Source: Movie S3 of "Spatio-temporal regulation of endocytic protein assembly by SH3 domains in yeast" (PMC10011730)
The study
The authors mutate or delete SH3 domains, which are protein-protein interaction domains, in endocytic proteins of living budding yeast (Saccharomyces cerevisiae). They use fluorescence microscopy to follow how endocytic proteins assemble and disassemble.

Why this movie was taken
Abp1 is an actin-binding endocytic protein with one SH3 domain at its C-terminus. To test what that domain does, Las17 was compared in cells with normal Abp1 and in cells whose Abp1 lacks it, abp1(SH3Δ). Las17 is the yeast WASp homolog, which promotes actin nucleation at endocytic sites on the plasma membrane. It is tagged with EGFP at its own gene (shown in grey; brighter means more Las17). Layout by the labels: left column, Las17-EGFP with normal Abp1; right column, Las17-EGFP abp1(SH3Δ); three example fields each. No drug treatment is mentioned. Probably wide-field epifluorescence; the focal plane is not stated for this movie. The printed clock runs from 0 to about 75 s over 250 frames, about 0.3 s apart. Scale bar 2 µm.

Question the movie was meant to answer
Does removing the Abp1 SH3 domain change where Las17 is found or how it behaves over time, and if so, how?

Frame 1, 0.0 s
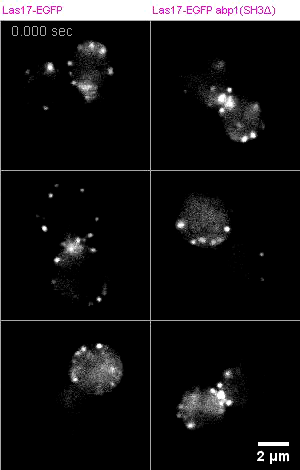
These budding yeast cells are taking up plasma membrane by clathrin-mediated endocytosis, and each Las17-EGFP spot marks a patch where the coat and actin machinery has gathered. From other work, Las17 arrives before actin and stays near the membrane at the base of the site. Once its inhibition is relieved, it and the type I myosins drive Arp2/3 to nucleate branched actin, which pulls the membrane inward against turgor. Abp1 then binds that actin network. Its SH3 domain brings in partners, including the kinases Ark1 and Prk1, that help take the machinery apart, so losing the domain could plausibly prolong Las17 at sites or misplace it.

At this moment both strains have assembled Las17 into discrete spots, many along the cell rim, with a fainter diffuse pool inside several cells, so Las17 reaches the cortex without the Abp1 SH3 domain. In the top and bottom mutant fields, the brightest spots crowd at a narrow junction, probably the bud neck, where endocytosis concentrates during cytokinesis. A control cell in the middle field has a hazier cluster in a similar place, so cell-cycle stage could explain the crowding. Because a single frame mixes young and old patches, lifetime and inward movement remain untested.

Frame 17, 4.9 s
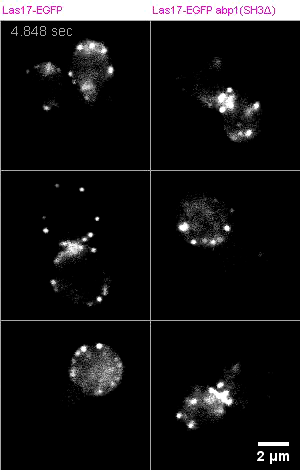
Both strains are turning over endocytic patches: Las17 is leaving some sites while accumulating at more of them. Bright patch signal rises by roughly 20-50% in all six fields over these 5 s, so the net gain is not tied to genotype; because separate fields share it, the start of imaging may contribute. In the middle control cells, one cortical patch far from the neck still fades out within about 2.5 s and another beside the neck dims. In the top mutant cell, one of a pair of patches at the far end is lost by about 2.7 s and a new one strengthens on the cell's side; the bottom mutant cell gains two patches away from the neck. So Las17 can be both recruited and removed without the Abp1 SH3 domain.

Most other patches persist in both strains, as expected if Las17 stays for tens of seconds, as reported elsewhere, and then departs quickly, probably as the actin phase ends. The crowded mutant neck sites also persist, but 5 s cannot separate delayed disassembly from normal lifetimes or overlapping patches. Diffuse signal falls in some mutant cells, possibly through bleaching.

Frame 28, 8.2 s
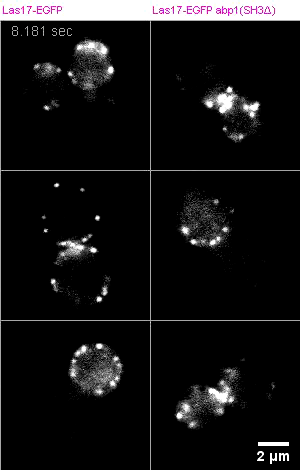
Both strains keep cycling Las17 through sites that are out of step with one another, as expected if each endocytic patch runs its own timer. In the middle control cells, one patch far from the neck gains Las17 while its neighbour and another rim patch lose it, and the round control cell below builds up several patches along one side.

The mutant shows the same mix. In the top mutant cell, a new patch beside the neck cluster goes from barely visible to bright in about 2 s, and others appear on the side of the adjoining cell body as a bright distal patch fades by 6.7 s. In the middle mutant cell, the largest patch shrinks over about 3 s while a new one emerges on the opposite rim. Such local gains argue against bleaching as the main cause of these losses.

One mutant spot does not stay put. In the bottom field, the compact spot in mid-cell shifts about 0.5 µm toward the far end in just over 1 s, by 6.1 s, then stays beside the patch there. It may be a Las17-bearing body that has left its site, although one spot handing over to another could look similar.

The mutant neck clusters stay bright, but individual sites overlap there, so slower disassembly remains possible.

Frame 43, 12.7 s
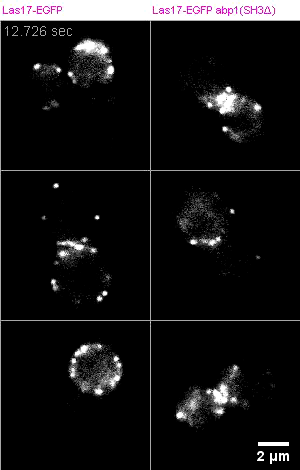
Las17 is leaving individual sites much faster than it builds up at others, and this holds with or without the Abp1 SH3 domain. In the middle mutant cell, a bright rim patch collapses to a faint haze in under 1 s, without visible inward travel. Two other rim patches fade over about 3-4 s, while a neighbouring one brightens from barely visible. In the middle control cells, two weak rim patches are lost by about 11 s as a new patch forms beside the neck. In the top control field, the small cell strengthens two patches.

Slow gain and abrupt loss would fit gradual recruitment to the coat, then release around the actin phase, though actin is not labelled here.

In the top mutant field, three or four crowded patches on the cell body draw together into one elongated mass by about 10-11 s and then a single compact patch by 12.4 s. Signal there falls by about a third, so some Las17 is released, but part of the change looks like coalescence, which could follow if actin-linked patches stay joined. The neck cluster stays bright. Disassembly does not strictly require the SH3 domain, but it could still be delayed, since most of these patches were already present when the movie began.

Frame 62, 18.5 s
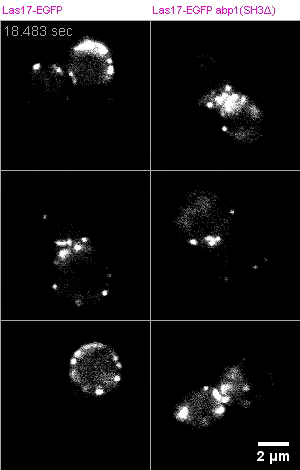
The mutant again shows Las17 on structures that shift position, now more clearly. In the bottom mutant field, haze mid-cell sharpens into a spot by 14.6 s. The spot closes roughly 0.9 µm on the bright patch at the cell's far end in about 3-4 s and merges with it by 18.5 s. It may be an internal Las17-bearing body, perhaps carrying coat or actin that was not dismantled, although a site on the cell surface nearest or farthest from the lens could look similar. In the top mutant, the single patch left on the cell body slips about 0.5 µm off the rim toward the neck between 15.5 and 18.5 s, softening as it goes. In the middle mutant cell, a rim spot emerges from haze by 15.8 s and is lost by 18.5 s, possibly another body crossing focus.

Control patches instead stay put while fading: both distal patches in the middle field are gone or nearly so by about 15.8 s, and the round cell below loses one of a pair by 16.7 s.

The abrupt mutant loss I earlier read as disassembly could therefore partly be movement out of focus. Without the SH3 domain, Las17 may stay on structures that leave the membrane, but this rests on few events.

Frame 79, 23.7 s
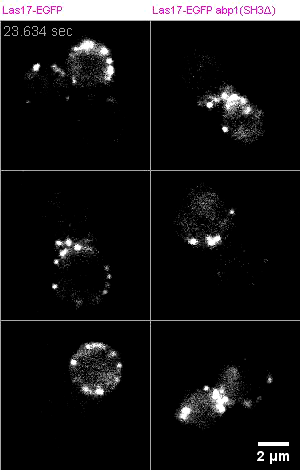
The bottom mutant field now gives clearer evidence of Las17 travelling. In the smaller cell body, a spot beside the neck cluster brightens as it crosses roughly 1.5 µm toward the far edge in about 5 s, moving fastest after 20.3 s at about 0.5 µm/s, while a second spot nearby holds its place. Intermediate positions favour transport over one patch fading as another forms, although faint signal already lay near the far edge. That distance far exceeds the few hundred nanometres of normal endocytic invagination. In other work, internalised endocytic vesicles travel along actin cables (PMC4775215), so Las17 may be riding such a detached body. Without Abp1's SH3 domain, failed recruitment of disassembly factors such as Ark1 and Prk1 could leave it attached.

In the top mutant, the patch that left the rim flickers and is compact again beside the neck cluster by 20.9 s. It is probably the same structure, though a new patch there cannot be excluded.

Control sites instead release Las17 in place: one rim patch in the middle field fades over about 3 s, and one in the round cell vanishes within about 1 s, while a new patch builds near the middle cell's neck. Several mutant rim patches also stay still, so any defect appears to affect only some sites.

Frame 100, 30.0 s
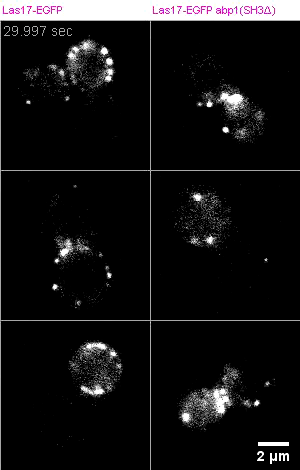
The bottom mutant's travelling Las17 body now pauses. Near the far edge it comes back a few tenths of a micrometre, brightens until about 26 s, then dims by 30 s. Taken alone this looks much like an ordinary cortical patch, but it does not undo the continuous path that brought the spot there. A neighbouring spot gains Las17 over about 3 s without moving.

In the top mutant, the spot beside the neck cluster closes on it by about 0.5 µm and merges with it around 28 s. If it is the patch that left the rim earlier, it has covered about 1 µm in all. Las17-bearing structures may thus gather at the neck as well as form there.

In the middle mutant cell, a bright spot appears in under 1 s by 30.0 s, on the side opposite its other patches, where only haze lay before. A Las17-bearing body moving into focus could explain this, though no approach path is visible and rapid recruitment in place is not excluded.

Control sites clear quickly: the round cell's side patch vanishes between 25.8 and 26.7 s, and the middle cell's neck group dwindles to one strong patch plus haze. The top mutant's neck cluster also loses a member, so release there does not require the SH3 domain.

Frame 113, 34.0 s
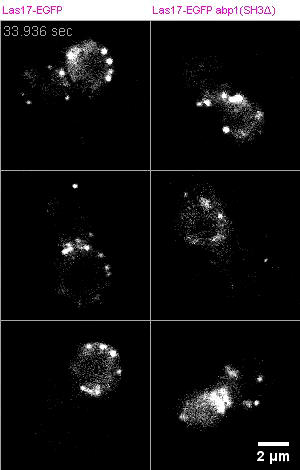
In both strains, Las17 is being released from older sites as others fill. In the middle control cells, two rim patches below the neck are lost by about 32-33 s, while a faint distal site brightens sharply between 31.2 and 32.7 s and the neck haze resolves into separate patches. A sudden Las17 increase is therefore not special to the mutant and need not mean a travelling body.

The bottom mutant's traveller has not been taken apart. It is bright again by 31.5 s, blurs at about 33 s and is compact by 34.0 s roughly 0.4 µm farther from the neighbouring spot, which holds its place. Renewed movement fits a detached Las17-bearing body better than an ordinary patch. The far-end patch of the same field, where the earlier spot merged, loses about a third of its signal by 31.8 s, so Las17 there is at least partly released.

In the middle mutant cell, the large patch stays bright until 32.7 s, then within about 0.9 s becomes a dim, diffuse remnant displaced roughly 0.6 µm, partly toward the interior. The structure may be shifting off the membrane, but the patch on the opposite rim dims at nearly the same moment, so a focus change could contribute. A third patch appears by 32.1 s. The neck clusters remain Las17-rich.

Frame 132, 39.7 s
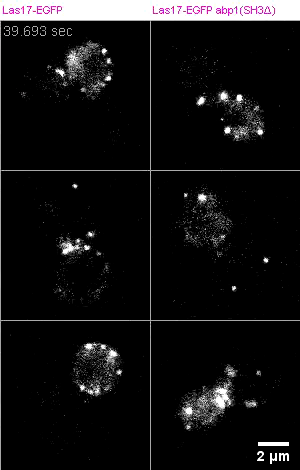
Las17 structures in the mutant keep moving and joining rather than simply emptying. In the bottom field, the traveller shifts a further 0.5 µm in about 1 s and only then fades, between about 35 and 38 s, leaving weak flickering signal at 39.7 s. Release after movement would explain this, though it could also have left focus; the spot beside it stays visible and in place.

In the middle mutant cell, the dim remnant of the large patch becomes a compact, bright spot again by 34.9 s, then wavers over a few tenths of a micrometre, dimming briefly at 38.8 s. A Las17-bearing body moving around the focal plane fits this better than disassembly, though overlapping patches could mimic it. In the top mutant field, two patches about 0.5 µm apart close up and become one bright spot by 37.9 s. Such coalescence could follow if actin-linked patches stay together without the Abp1 SH3 domain, but one site fading as its neighbour grows is not excluded.

The control patches stay in place as they turn over: two spots in the top field are lost by about 39 s, and the round cell's lower arc dims into separate spots. Ordinary turnover continues in the mutant too, with the top neck's largest accumulation shrinking by 37 s and a new rim patch building from 37.9 s.

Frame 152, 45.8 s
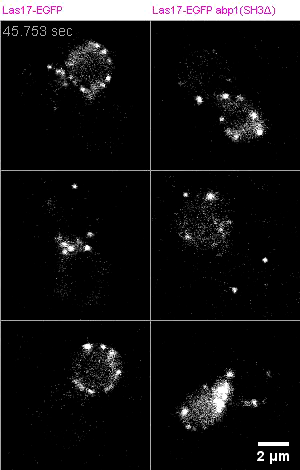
In the middle mutant cell, the bright Las17-bearing body keeps moving rather than being taken apart. It slides about 0.5 µm along the cell edge, mostly within the first 3 s, staying compact until it softens at 45.8 s. A small patch beside it holds its position, so drift of the whole cell cannot explain the motion, and the intermediate positions make one patch replacing another less likely. Losing the Abp1 SH3 domain probably leaves some Las17 on mobile, actin-linked bodies, though actin is not visible and this is one structure.

Most mutant sites still cycle in place. In the top field, one rim patch collapses between 42.8 and 44.9 s and another fades as neighbours fill, including one that emerges from haze within about 1 s. The bottom neck cluster stays Las17-rich.

Control sites also turn over without clear travel: the round cell's large upper patch dims after 42.8 s, and the top cell's neck patch weakens as a new one forms beside it.

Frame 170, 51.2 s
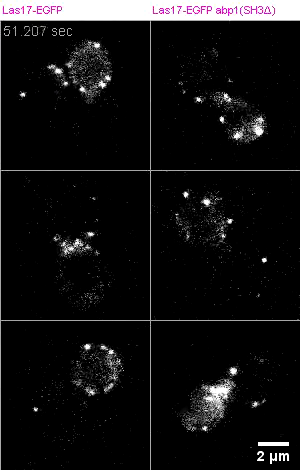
In the middle mutant cell, the mobile Las17 body now drifts inward, about 0.4 µm in small steps, becoming smaller but staying compact. The rim patch beside it holds its place and brightens, again ruling out whole-cell drift. Las17 normally stays near the membrane at the site's base, so this body may be partly detached, with the machinery still attached for want of Abp1's SH3 domain. A fading cluster of overlapping patches could look similar.

Other mutant sites release Las17 promptly. A patch far below that body nearly vanishes within 0.9 s, and the bottom cell's far-end patch blurs and disperses in about 2-3 s. The bottom neck cluster changes shape but stays bright, which fits continued renewal as well as delayed release.

Controls turn over in place: the round cell's side patch fades, and the middle neck's bright foci dim. New distal patches appear around 49.4 s in the top and bottom fields, and both are bright by 51.2 s.

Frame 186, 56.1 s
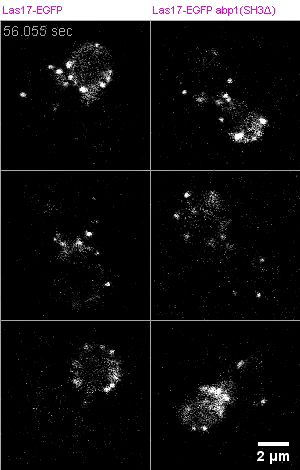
Some mutant sites appear to release Las17 only after it has moved. In the middle mutant cell, the body that had been drifting inward loses its compact core between 51.2 and 52.8 s and leaves haze, while the rim patch beside it stays bright and in place. Without Abp1's SH3 domain, Las17 may therefore leave the membrane late rather than never, though slipping out of focus would look similar. In the bottom mutant field, a bright patch just beyond the neck shifts about 0.6 µm away from it, mostly after 52.8 s, then dims and elongates by 56.1 s. Patches elsewhere in that field do not shift with it, so Las17 is probably on another mobile structure.

Ordinary turnover continues: the top mutant loses a patch beside its neck within 1 s.

Control sites still turn over in place. The bottom distal patch that appeared around 49.4 s falls to about a third of its brightness by 54.8 s, leaving a faint remnant at the same spot, and a new rim patch builds in the middle cell from 53.6 s. Short bright phases of Las17 are thus not mutant-specific.

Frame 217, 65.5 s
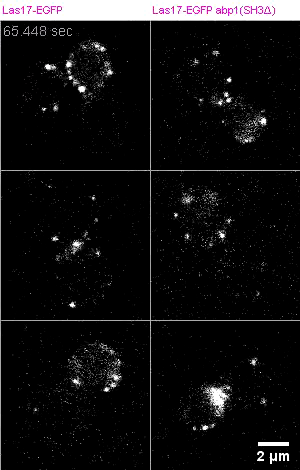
The mutant's travelling patch beyond the bottom neck is not taken apart yet. It shifts a further 0.7 µm or so from the neck by 57.6 s, blurs to haze by 60.6 s, and is compact again by 65.5 s. Another patch in that field dims and partly recovers while staying put, so a focus change may contribute to the fading but not to the shift. The earlier dimming there need not have been late release.

That neck cluster closes up into one bright mass from about 59 s while haze in the cell body falls to almost nothing. Las17 may be piling up there through delayed removal, active recruitment during cytokinesis, or both, but much of the mass is at the display limit, so foci inside it could be hidden.

Other mutant sites release Las17: the top cell's large far-end patch breaks down to haze between 59.1 and 64.0 s, and the middle cell's bright rim patch is largely lost by 59.1 s as others build.

Controls turn over in place, with a distal patch in the middle field building to full brightness from 59.1 s. A side patch there fades at 59.1 s and reappears at 60.0 s, so flickering is not mutant-specific.

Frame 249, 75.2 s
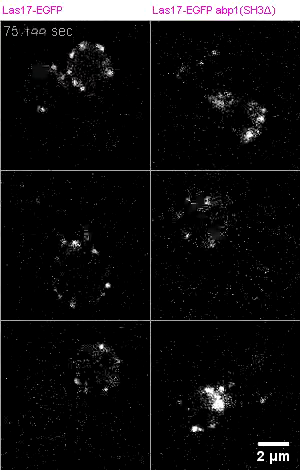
The bottom mutant's travelling patch finally loses its Las17, blurring by 70.3 s and nearly gone by 73.7 s. A stationary patch nearby stays compact through 73.7 s, so a whole-field focus change is unlikely. This supports late release after movement, although the structure itself could have left focus. The fused neck mass separates into distinct foci, which fits many crowded sites better than one permanent aggregate.

In the top mutant, the long-lived neck foci soften into haze by 71.9 s, while haze in the adjoining cell body gathers into several far-rim patches from 70.3 s. Assembly therefore continues without the Abp1 SH3 domain.

The middle control's distal patch, which began building near 59 s, dims by only about a quarter after 69 s and is still bright and in place at 75.2 s, while a rim patch that rose from 66 to 69 s dips and strengthens again at the end.

Overall, the mutant keeps cortical recruitment and turnover. Its clearest defect is Las17 on a few structures that move, probably from incomplete disassembly; a longer patch lifetime is not established by these fields.

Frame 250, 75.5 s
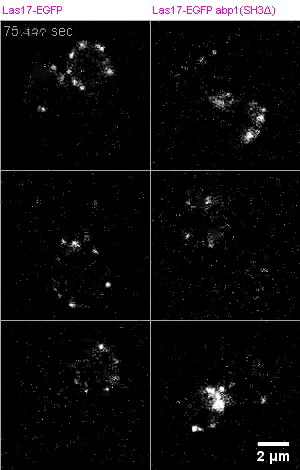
Neither strain visibly changes its endocytic sites in this last 0.3 s, which is expected because even the fastest losses seen earlier took most of a second. The mutant neck clusters and far-rim patches keep their Las17, and so do most control rim patches. In the round control cell, one side patch looks dimmer, and a patch at the base of the middle control cell looks more compact. With a single frame-to-frame step and no later frame to confirm them, neither counts as release or recruitment.

The movie therefore ends with both strains still holding Las17 in cortical patches, so Las17 can reach the membrane and turn over without the Abp1 SH3 domain. The mutant's few apparently mobile structures remain the best hint of a defect, probably Las17 staying attached when disassembly is incomplete. Confirming that would need tracking of many patches, ideally with a labelled actin or coat marker.

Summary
Budding yeast take up plasma membrane at cortical patches, and each Las17-EGFP spot marks a site where actin nucleation is being prepared or is under way. From other work, Las17 accumulates before actin, promotes Arp2/3-driven branching and leaves as internalisation proceeds. Abp1's SH3 domain helps localise the kinases Ark1 and Prk1 (PMC4114835), which promote coat and actin disassembly (PMC4775215).

Both strains held discrete cortical patches at 0 s and kept turning them over out of step until 75.5 s. Control sites filled and emptied in place, as in the middle cell's distal patch (about 29-52 s). Many mutant sites did the same, but several Las17 structures travelled or merged. In the bottom field, one closed on the far-end patch by 18.5 s. Another crossed about 1.5 µm from beside the neck by 23.7 s, paused, moved again at 33-35 s and faded by about 38 s. A third moved beyond the neck (about 53-58 s) before fading by 73.7 s. In the top cell, a rim patch appeared to drift about 1 µm and join the neck cluster by about 28 s; in the middle cell, a body slid and drifted inward (about 40-52 s). Bright patch signal rose in all six fields at first and fell later, the fall probably partly through bleaching.

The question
The movie answers it largely for movement, less so for timing. Las17 does not need the Abp1 SH3 domain to reach the cortex, concentrate near the neck or leave many sites. What changes is that some mutant Las17 stays on structures that move. Followed spot by spot, roughly 4-17% of mutant structures, depending on how strictly positions were linked, strayed more than 0.5 µm, against 0-2% in the controls; typical excursions were about twice as large in the mutant. Such movement, and merging of patches, fits incomplete disassembly. In other work, internalised vesicles move along actin cables, and blocking Ark1/Prk1 leaves vesicles in actin clumps (PMC4775215). A companion movie of this study agrees: an Abp1(SH3Δ)-EGFP body persists for the whole minute shown. Focus changes and overlapping patches could mimic individual events, and only a few cells are shown. A longer lifetime is not established: patches seen from start to finish did not last longer in the mutant, but movement and crowding interrupt them.

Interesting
1. Mutant Las17 structures seemed to coalesce: crowded patches on the top cell's side drew together by 12.4 s, two more became one by 37.9 s, and the bottom neck closed into one mass from about 59 s before separating. They may share undissolved actin, or simply overlap; the neck mass was also at the display limit. Confidence is moderate for the side patches and low for the neck. Stage-matched cells imaged in three dimensions with labelled actin would separate these options.

2. Las17 rose abruptly at some sites in both strains, including a control distal patch at 31.2-32.7 s. This could reflect cooperative recruitment or a patch entering focus. Confidence is low to moderate. TIRF imaging with an early coat marker would show whether the site existed beforehand.

3. Some patches dimmed and recovered in nearly the same place, such as a control side patch at 59-60 s and the middle mutant's body at 33-35 s. They could be reused sites, stalled attempts or focus flicker. Confidence is low. Two-colour, multi-plane tracking with Sla1 and Abp1 would tell a new site from a persisting one, and show whether the mobile bodies carry actin.

